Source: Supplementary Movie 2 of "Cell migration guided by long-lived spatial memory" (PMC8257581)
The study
The authors plate isolated epithelial cells on narrow micro-contact-printed fibronectin lines, which limit movement to one dimension, film them for many hours, and analyse the position of the two cell ends over time to learn what governs cell trajectories.

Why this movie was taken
It is one of the basic examples of how an isolated MDCK cell behaves on a line after seeding. Phase contrast, single panel, no fluorescent marker; the 20 µm wide track runs horizontally but is not itself marked in the image. Cells were treated with mitomycin C beforehand to prevent division. The methods give 6 min between images for line experiments. The printed clock appears to be hours:minutes, 00:00 in the first frame and 07:36 in the last; given the number of frames it may restart after 24 h, so total duration is unsure. Many frames appear to be duplicates. Scale bar 100 µm.

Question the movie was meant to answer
How do the shape, length and position of an isolated cell on a narrow adhesive line change, if at all, over long times?

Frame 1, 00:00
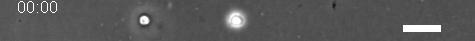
The system is an isolated MDCK cell, an epithelial cell from dog kidney, given a fibronectin strip 20 µm wide as its only adhesive ground. In general, integrins bind fibronectin and link it to actin. Actin polymerisation pushes lamellipodia outward, while myosin II contraction and membrane tension pull the ends back. On a line, this contest plays out at just two ends: if they are balanced the cell should spread and stay put, and if one dominates the cell should polarise and migrate. Mitomycin C blocks division, so changes in length or position should reflect spreading, contraction and migration. The movie asks whether a cell without neighbours to guide it settles into one of these states or switches between them.

At the start, two round, strongly refractile bodies sit about 120 µm apart, too far to touch. Sizes in these notes take the printed bar as 50 µm, not 100 µm, because another published copy of this same recording carries a 100 µm bar twice as long, and that scale fits a cell held on a 20 µm strip. The larger body is probably a freshly seeded cell, still nearly spherical under cortical tension; its bright halo in phase contrast indicates a thick, unspread body. The smaller one, with a dark rim, could be another rounded cell at a different height, or a dying one. Neither shows a lamellipodium or elongation, so no migration axis is evident yet. The stretch of track beyond the larger cell is unoccupied.

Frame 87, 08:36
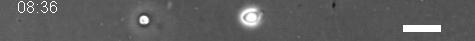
The cell polarises within minutes, reverses once while spread, then becomes a small, rounded shuttling migrator. From 00:24 to 01:12 the thick body creeps about 15-20 µm toward the small body and pays out a thin tail whose tip stays pinned. By 01:36 the roles have swapped: a broad, ragged, probably lamellipodial front faces away from the small body and a thin tail points toward it, with the cell about 70 µm long. By 01:48 the tail has snapped in by about 35 µm, probably as contraction broke its adhesions.

After a second, shorter stretch the cell rounds up by 02:48, but rounding does not stop it. From about 03:30 it runs back and forth over roughly 40 µm of track, making about seven round trips by 08:42, one every 45 min, at about 1.7 µm/min. It stays compact on most trips; around 05:00 a pinned tail draws it out briefly before giving way. Such regular, directed runs imply active migration, so thin lamellipodia are probably hidden under the bright halo.

It turns at nearly the same two places each time. It may be confined to ground it has already touched, perhaps marked by deposited matrix, or an internal polarity oscillator may time the turns. Mitotic rounding is unlikely, given mitomycin C and no daughter cells. The smaller body neither spreads nor moves, making a dead cell or debris likelier.

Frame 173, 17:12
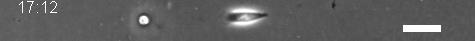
The cell keeps shuttling over nearly the same short stretch of track, but it now spreads on most trips and its runs become longer and less regular. It still turns about every 25 min until 11:12, and by 15:36-16:48 a single run takes over an hour. Body excursions are about 40 µm for most of this time and about 50 µm by the end. Two trips are cut short, near 11:36 and 14:36, when the cell turns again before reaching the side near the small body. At 11:36 thin extensions flank both ends of a nearly symmetric cell, as expected if two lamellipodia compete before one wins.

Its length cycles between a compact, refractile form of about 30 µm, seen at the far turn near 14:12, and about 75 µm in mid-run at 16:12. In these runs the tapered end trails and is probably an adherent tail under tension, while the broad, blunt end leads. The taper faces the small body at 13:48 and 16:12, as the cell runs away, and lies at the other end at 17:12, as it heads back.

The cell turns well short of the small body, so contact cannot explain the reversals. The far limit has crept outward by about 10 µm, which suggests that the cell extends its permitted ground slightly, although an internal oscillator whose period is lengthening remains possible.

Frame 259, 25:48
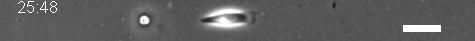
The cell is shuttling over steadily longer distances, with a compaction at most turns and a stretch in mid-run. It makes eight further turns by 25:24, roughly one per 50-60 min, while body excursions grow from about 50 to nearly 90 µm at about 1.3 µm/min. Every turn on the far side (19:00, 21:00, 22:36 and 24:24) carries the leading end about 5-8 µm past the previous one, and the near-side limit moves about 15 µm closer to the small body. The cell therefore seems to push out the edges of its own territory, as expected if it moves readily over ground it has already conditioned and only hesitantly beyond it; deposited matrix is a candidate, not seen here.

It is compact and refractile at 19:12 and 20:00, and almost spherical, about 30 µm across, at 25:24-25:36, then stretches to about 75 µm in between. At 22:48, just after a far turn, a thin fringe reaches toward the small body while the old front still holds; by 23:12 that old front has been drawn in by about 60 µm. Protrusion at the new end thus comes before release of the old one, which myosin tension probably completes. The earlier round phases were probably the compact stage of the same cycle.

The former front becomes the tapered tail of the next run, as at 17:36, 18:24 and 19:36. At 25:48 a thin, probably lamellipodial sheet leads the cell away from the small body again.

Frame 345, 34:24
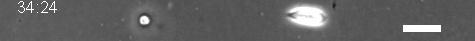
The cell now shuttles in long, regular runs, and each turn carries it beyond the last. It turns near 27:10, 28:40, 31:00, 32:48 and 34:30, so each run takes about 1.6-2 h, roughly twice as long as before. Body travel per run rises from about 95 to 140 µm, while average speed stays near 1.1 µm/min. Longer travel, not slower movement, therefore accounts for most of the longer cycle, which speaks against a reversal clock of fixed period.

At the far side the leading end turns about 20 µm farther out at 27:10 and again at 31:00, then about 10 µm farther at 34:30; on the near side it gains about 10 µm per visit. This fits a cell that reverses soon after its front leaves already visited ground, perhaps because only visited ground carries deposited matrix. A polarity oscillator whose period lengthens as the cell spreads is an alternative.

At 25:48, 28:00, 29:24 and 31:48 a thin sheet or looped rim leads and a taper trails, so a lamellipodium probably drives each run. The cell lengthens to about 85 µm in mid-run and compacts to about 30-40 µm near the far turn at 30:48, repeating the stretch-and-compaction cycle.

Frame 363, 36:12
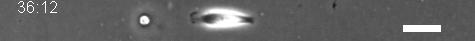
The cell completes a reversal, and the order of events at its two ends can now be read. At 34:24 it is compact, at the far limit of its range. By 34:48 the end facing the small body has advanced about 28 µm while the opposite end stays put, stretching the cell from about 53 to 85 µm. Only then does the old front give way, drawing in about 25 µm by 35:12 while the new front slows. Protrusion therefore comes first; the tension it builds, with myosin contraction, probably breaks the rear adhesions. The sequence then repeats: the front leaps about 27 µm by 35:24 with the rear pinned, stretching the cell to about 105 µm, and the rear gives way by about 33 µm by 35:36. A faint fringe at the rear at 35:12 could be a last competing protrusion, but it does not persist.

From 35:36 both ends advance together at about 1.3-1.4 µm/min, keeping the length near 80 µm, with a broad, ragged, probably lamellipodial front and a tapered tail. Stepwise stretch and release has become smooth running, probably as rear adhesions yield more easily.

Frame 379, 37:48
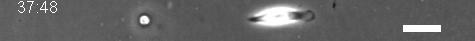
The cell reverses again, and this time the trailing end gives way before it becomes the new front. From 36:12 to 36:24 the front facing the small body slows to about 0.5 µm/min while the tapered tail draws in about 20 µm, shortening the cell to about 67 µm. The tail keeps drawing in until 36:36, leaving a compact, refractile cell of about 47 µm. By 36:48 a thin, probably lamellipodial sheet has grown from that former tail, and the old front has lost its ragged edge. The old front then retracts about 37 µm by 37:00, keeping a rounded body behind the advancing sheet. Compaction thus comes before as well as after the switch in front.

Tail release may relieve tension and free that end to protrude; a loss of front-directed polarity is an alternative. The cell re-stretches to about 80 µm by 37:12, with its old front now a tapered tail, and runs away at about 1.5 µm/min. It turned some 40 µm short of the small body. The earlier rule that protrusion comes first needs refining: front stalling and tail retraction can precede it.

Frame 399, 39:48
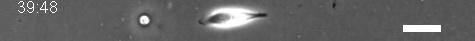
The cell finishes its run away from the small body, reverses and is now migrating back. This turn starts with a weakening front. At 37:48 the front carries a looped, thin rim, probably a ruffling lamellipodium; this is fainter at 38:00 and gone by 38:24, although that end is still inching forward and has narrowed. Both ends then draw in by about 10 µm, leaving a compact cell of about 62 µm at 38:48. Myosin contraction probably wins briefly while neither end protrudes strongly.

By 39:12 the old tail has become a broad front that has advanced nearly 50 µm, about 2 µm/min. The old front is drawn in as a tapered tail, and the cell is stretched again to about 87 µm. This supports loss of front polarity as the trigger, since no abrupt tail release is seen beforehand.

Turns near 34:30, 36:40 and 38:40 are about 2 h apart, a roughly 4 h cycle. The much shorter cycles of the first day, at similar or higher running speed over less track, make a fixed internal period unlikely. The front fades close to where the last far turn occurred, so the edge of previously visited ground may still set where it weakens.

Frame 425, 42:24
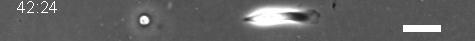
The cell completes another reversal, and all its stages can now be put in order. Until 40:12 it runs toward the small body; by 40:48 its front has slowed to about 0.4 µm/min while the tapered tail draws in twice as fast, shortening the cell from about 85 to 68 µm. This again suggests that protrusion weakens as rear contraction continues. By 41:12 the former tail has broadened into a blunt front with a faint, probably lamellipodial fringe, but the old front has barely moved, so adhesions there probably still hold.

They then give way: the old front retracts about 50 µm by 41:36, leaving a compact, refractile body, thickened as tension is released. The new front advances at up to 2 µm/min, its thin looped rim probably ruffling, and re-stretches the cell to nearly 100 µm by 42:24.

This turn comes about 2 h after the last, keeping the roughly 4 h cycle. It also occurs nearer the small body, about 30 rather than 40 µm away. The boundary is therefore not fixed in the track; as on earlier trips, the cell oversteps its previous limit before turning.

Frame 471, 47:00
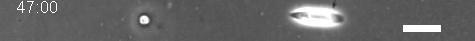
The cell falters in a tug-of-war between its two ends over a much shorter stretch of track, so its shuttling is less regular than before. It runs away from the small body at about 0.5 µm/min until 43:12. By 44:00 its tail has drawn in by about 20 µm behind a nearly stalled front, compacting it from about 98 to 72 µm. The old front then gives way first, drawing in about 30 µm by 44:36, and the former tail protrudes toward the small body by 44:48. But the old front re-extends by 45:00, stretching the cell to nearly 120 µm, so this first switch fails to settle. That end finally snaps in by about 50 µm by 45:24, leaving a compact cell of under 60 µm.

The end facing the small body then advances about 30 µm by 45:48, yet the opposite end has again extended with a faint fringe. This time the second end wins: the end facing the small body draws in by about 30 µm by 46:12 and keeps withdrawing until 47:00, while the other resumes its run.

The body turns near 44:15 and 45:50, roughly 3 and 1.5 h after the preceding turns, so the earlier 4 h cycle is not a fixed clock. The second turn comes about 120 µm short of the small body, well inside ground already visited. Edges of conditioned ground therefore cannot explain every reversal; near-balanced competition between two protruding ends probably can.

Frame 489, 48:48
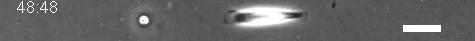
The cell reverses again, then shows that a sudden tail release need not end a run. The trailing end nearer the small body draws in about 10 µm by 47:12 while the opposite front stays put, leaving a compact cell of about 60 µm. That former tail then protrudes by 47:36, so rear retraction again precedes the switch. The turn comes about 1.5 h after the last, again shorter than the earlier 2 h spacing.

The new front, with a thin looped rim that is probably a ruffling lamellipodium, advances at about 1.2 µm/min and stretches the cell to nearly 100 µm by 48:12. The rear then snaps in by about 35 µm by 48:24, probably as tension breaks its adhesions. Yet the front keeps advancing and re-stretches the cell to just over 100 µm by 48:48, with the rear tapering again.

One refinement: released tension alone is not enough to restart protrusion at the tail; the cell probably reverses only when the existing front has also weakened.

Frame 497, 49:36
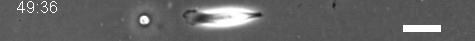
The cell keeps running toward the small body as a polarised migrator, with protrusion at the front and retraction at the rear now nearly matched. Its front advances steadily at about 1.1 µm/min, while the tapered tail follows at about 1.4 µm/min until 49:12 and about 0.8 µm/min afterwards. Length therefore dips only slightly, from about 103 to 97 µm, and recovers to about 103 µm by 49:36. Rear adhesions are probably giving way piecemeal under tension, rather than in the sudden release seen at 48:24.

The thin rim at the front shrinks to a one-sided hook at 49:12 and reopens as a broad loop at 49:36, as expected of a ruffling lamellipodium, yet the advance does not slow. A briefly smaller rim is therefore not enough to signal a reversal. This supports the idea that a strong front sustains polarity: the run has lasted more than 2 h, longer than the last one, and the front is now about 45 µm from the small body.

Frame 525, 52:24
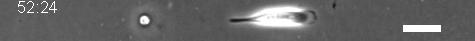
The cell ends its long run and reverses, with the front fading before the tail becomes a leading edge. Its advance toward the small body slows from about 0.9 µm/min to 0.3 µm/min by 50:24, and its rim shrinks to a one-sided remnant while that end draws back slightly by 50:48. Meanwhile the tail pulls in gradually and broadens from a taper into a blunt end, giving a nearly symmetric cell, probably with two weak ends competing. By 51:00 the former tail carries a faint fringe and has begun to extend, while the old front still holds. The old front then collapses, drawing in about 60 µm by 51:24 and leaving a compact, refractile cell of about 65 µm; by 51:36 the new front has advanced about 50 µm.

Here the tail broadens and starts to protrude without an abrupt snap, supporting front weakening as the more important condition for reversal. The collapsed end briefly puts out a thin sheet again at 51:36-51:48, but this loses by 52:00. A thin looped rim then leads at about 1 µm/min, stretching the cell to roughly 114 µm and drawing its rear into a narrow, probably tensioned tail.

The turn, some 3.5 h after the last, comes about 15 µm from the small body, the closest yet, with no visible contact. There is again no fixed period, and the cell has overstepped its earlier near-side limit once more.

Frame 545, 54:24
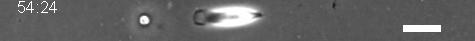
The cell reverses again. This time its two ends visibly compete while it is stretched to about 135-140 µm, the longest yet. Its front runs away from the small body at about 1 µm/min until 52:48, then nearly stalls as its thin rim disappears by 53:12. By then the tail has re-extended by over 15 µm, with a faint, probably lamellipodial fringe. That protrusion withdraws by 53:24 while the old front still edges forward, so the first attempt to switch fails.

The old front then snaps in by about 32 µm by 53:36, probably because high tension breaks adhesions weakened by lost protrusion. The tail also draws in by about 15 µm, broadening into a blunt end, and it leads back at 1.7-2.2 µm/min with a looped rim. The cell compacts to about 60 µm and re-stretches to about 90 µm by 54:24.

Tail protrusion can therefore start without prior compaction, which weakens the idea that released tension is needed. Front weakening remains the common precursor. The turn comes just over 2 h after the last.

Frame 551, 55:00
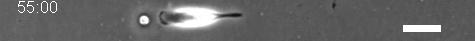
The cell runs toward the small body as a polarised migrator, but its front is losing speed as the cell stretches. The front's advance falls from about 1.8 to 1.2 and then 0.8 µm/min, while the rear follows more slowly at 0.5-1 µm/min, so length rises from about 90 to 110 µm, with most of the gain before 54:36. The thick body advances about 50 µm, nearly twice as far as the rear tip, and the trailing end is drawn into a narrow stalk about 30 µm long. Adhesions near its tip are probably slipping or turning over under tension instead of snapping.

Rising tension may be opposing protrusion, although front polarity could also be weakening. The looped rim, probably a ruffle, persists, and no protrusion appears at the tail, so no reversal has begun. The front is now about 13 µm from the unmoved small body, matching or slightly passing its closest earlier approach, still without visible contact.

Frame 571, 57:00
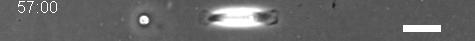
The cell reverses after a long standoff near the small body, with both ends protruding before the old front collapses. By 55:36 the front loses its looped rim and stalls, while the stalk-like tail draws in by about 13 µm and broadens into a blunt end, shortening the cell to about 95 µm. The front briefly recovers, regaining a one-sided hook and advancing about 7 µm by 56:00, but by 56:24 it has stopped and the former tail has extended by about 12 µm. That tug-of-war stretches the cell to about 115 µm.

The old front then retracts about 65 µm by 56:48, at no less than 2.7 µm/min, probably as tension breaks adhesions no longer supported by protrusion. The compact cell runs away at about 1.5 µm/min behind a looped rim, and a faint fringe at its new rear may be a weak competing protrusion.

Front weakening again comes first. The turn, nearly 3 h after the last, occurs under 10 µm from the small body; no contact is visible, though a very thin one could be missed.

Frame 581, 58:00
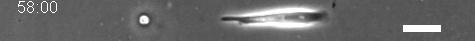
The cell keeps the polarity set by its last reversal and runs away from the small body, but its rear resists twice. The faint fringe at that rear is gone at 57:12, yet by 57:24 the rear has grown out again as a thin tail with a faint tip, about 15 µm back toward the small body. With the front still advancing, this stretches the cell to about 150 µm, the longest yet. The protrusion has withdrawn by 57:36, so this competing end loses. The front advances at about 1.9 µm/min to 57:12, then about 0.9 µm/min to 57:36, while the thick body moves forward and leaves a dark, thin tail behind a narrow neck, so rear adhesions are probably still holding.

The rear then slides forward at about 0.8 µm/min without snapping, probably as adhesions yield piecemeal. Length is still about 145 µm at 57:48, and the body has flattened by 58:00.

The front's looped rim fades at 57:36, returns one-sided at 57:48 as the front speeds up to about 1.4 µm/min, then fades again as it slows. High tension may be opposing protrusion. The front is weakening, but with no protrusion left at the tail, no reversal has started.

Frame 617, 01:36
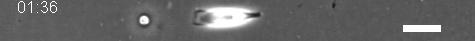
The cell reverses again, after its front falters and recovers once. It first stretches to about 155 µm by 58:36, at least as long as ever before, as the front regains a hooked rim. By 59:12 the rim is gone, the front has slipped back about 5 µm and the tail has drawn in by about 38 µm, probably as tension breaks its adhesions. Yet the front revives, advancing about 17 µm by 59:48 while the tail remains a narrow stalk. Front weakening plus tail retraction is therefore not enough; the tail probably must also rebuild a protrusive end.

At 00:24 that end is broad and blunt and the old front has stalled without its rim. By 01:00 the old front has retracted about 97 µm, leaving a compact cell of about 55 µm, which re-stretches to about 90 µm by 01:36 behind a ruffling front moving at about 1.7 µm/min. The turn comes nearly 4 h after the last and about 15 µm beyond any earlier far-side limit.

The clock wraps at 60 h, not 24, so about 61.6 h have elapsed.

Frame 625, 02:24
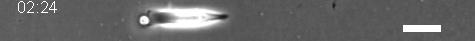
The cell keeps running toward the small body as a polarised migrator and now, for the first time, appears to touch it. Its ruffling front advances at about 1.7 µm/min to 02:00, still about 20 µm short, then at about 0.9 µm/min to 02:24. By then its dark leading edge meets the body and a hooked remnant of the rim lies beside it. The front may extend farther underneath or alongside, but the body's bright halo would hide a thin sheet.

The tapered rear follows at about 0.8, then 1 µm/min, so the cell stretches from about 88 to 110 µm and then holds its length. Rear adhesions are probably yielding gradually as contraction keeps pace with protrusion.

The front was already slowing at similar stretch in earlier runs, so the body need not be the cause. The body does not move, and no protrusion appears at the tail, so contact has not yet triggered a reversal.

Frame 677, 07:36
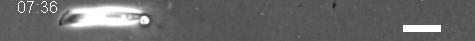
The cell migrates past the small body, attempts a reversal and abandons it, then resumes its original direction. By 03:12 its front has passed about 45 µm beyond the body at roughly 1 µm/min. The body is not displaced, so it is neither a barrier nor a trigger for turning, and the cell can leave the ground it had shuttled over.

By 04:00 the front has lost its rim and nearly stalled, while the tail has broadened and grown a hooked, probably lamellipodial fringe. That end advances at least 28 µm by 05:00, and the thick cell body shifts with it. The old front draws back but regains a hook, then re-extends about 20 µm by 06:00, so two protruding ends stretch the cell to about 180 µm, the longest yet.

The opposing end then loses, retracting into a narrow stalk by 06:48. By 07:36 it has withdrawn almost to the body, behind a ruffling front. Even front weakening plus tail protrusion therefore does not ensure reversal; the old front must probably also fail to recover.

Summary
An isolated MDCK cell on a fibronectin line is polarised by competition between its two ends: probably lamellipodial protrusion pushes outward, while adhesion and actomyosin tension resist it or pull the ends in. Over about 67.6 h (the clock wraps at 60 h), the cell shuttles back and forth almost throughout, over a growing stretch of track. After an early spread and one reversal, it makes round trips of about 45 min over some 40 µm while mostly rounded (03:30-09:00). It then spreads, and its excursions grow to nearly 90 µm with turns about hourly (18:00-25:24), and to about 140-145 µm with turns about every 2 h (31:00-41:00). Running speed stays near 1-2 µm/min, so longer travel explains much of the longer cycle. From 43:00 the turns become irregular, 1.5-4 h apart. In the reversals followed closely, the front usually lost speed and often its ruffling rim, the old tail broadened and protruded, and the old front retracted, compacting the cell before it re-stretched. The order varied, and counter-protrusions sometimes failed. Maximum length rose from about 75 µm in the first day to about 155 µm (58:36) and 180 µm (66:00, clock 06:00). The cell finally passed the small body, made a failed reversal near clock 05:00 and continued. Sizes take the printed bar as 50 µm: another published copy of this recording has a 100 µm bar twice as long, which makes the widest fronts 20 µm, the width of the track.

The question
For this cell the answer is clear: shape, length and position all keep changing in a self-sustained oscillation, and no static state is reached. The file is labelled a static cell, but the same recording serves as the control in the paper's conditioned-track movie, described there as the oscillating cell, while the film labelled oscillating shows a cell that only lengthens and jitters around one place. The two labels therefore appear exchanged. The leading end turned about 80 µm from the small body at first and under 10 µm from it by 56:24, and the far limit moved out by about 125 µm by 60:00. The period is not fixed: it lengthens with the distance travelled. One cell cannot show how typical this is, and neither polarity signals nor what confines the shuttling is visible.

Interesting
First, until about 44:00 most far-side turns, and from about 25:00 most near-side turns, slightly overstepped the previous limit. The cell may move readily over ground it has marked, perhaps with deposited matrix, and reverse soon after leaving it. In the companion film, a cell on a conditioned track runs about 1.2 mm in under 9 h without turning, whereas this cell stays within about 40-50 µm over similar hours. Confidence is moderate to high that track history matters, low for its molecular basis; the short turns near 45:50 show that other causes exist. Test: stain for deposited matrix, or remove or block it on conditioned tracks.

Second, maximum length more than doubled after the first day. The companion cell that stays in place lengthens about as strikingly, so shuttling is not required. Continued growth under mitomycin C, increasing spreading or weaker contractility could explain it. Confidence is high for length, low for cause. Test: measure volume and traction in cells blocked by another method.

Third, reversals can fail (44:36-45:00; 53:12-53:24; clock 04:00-07:36), even after tail protrusion. The ends may inhibit each other, through shared polarity signals or tension, so the old front must also stay weak. Confidence is moderate. Test: image Rac activity at both ends, and activate Rac optogenetically at the tail while the front is strong or fading.

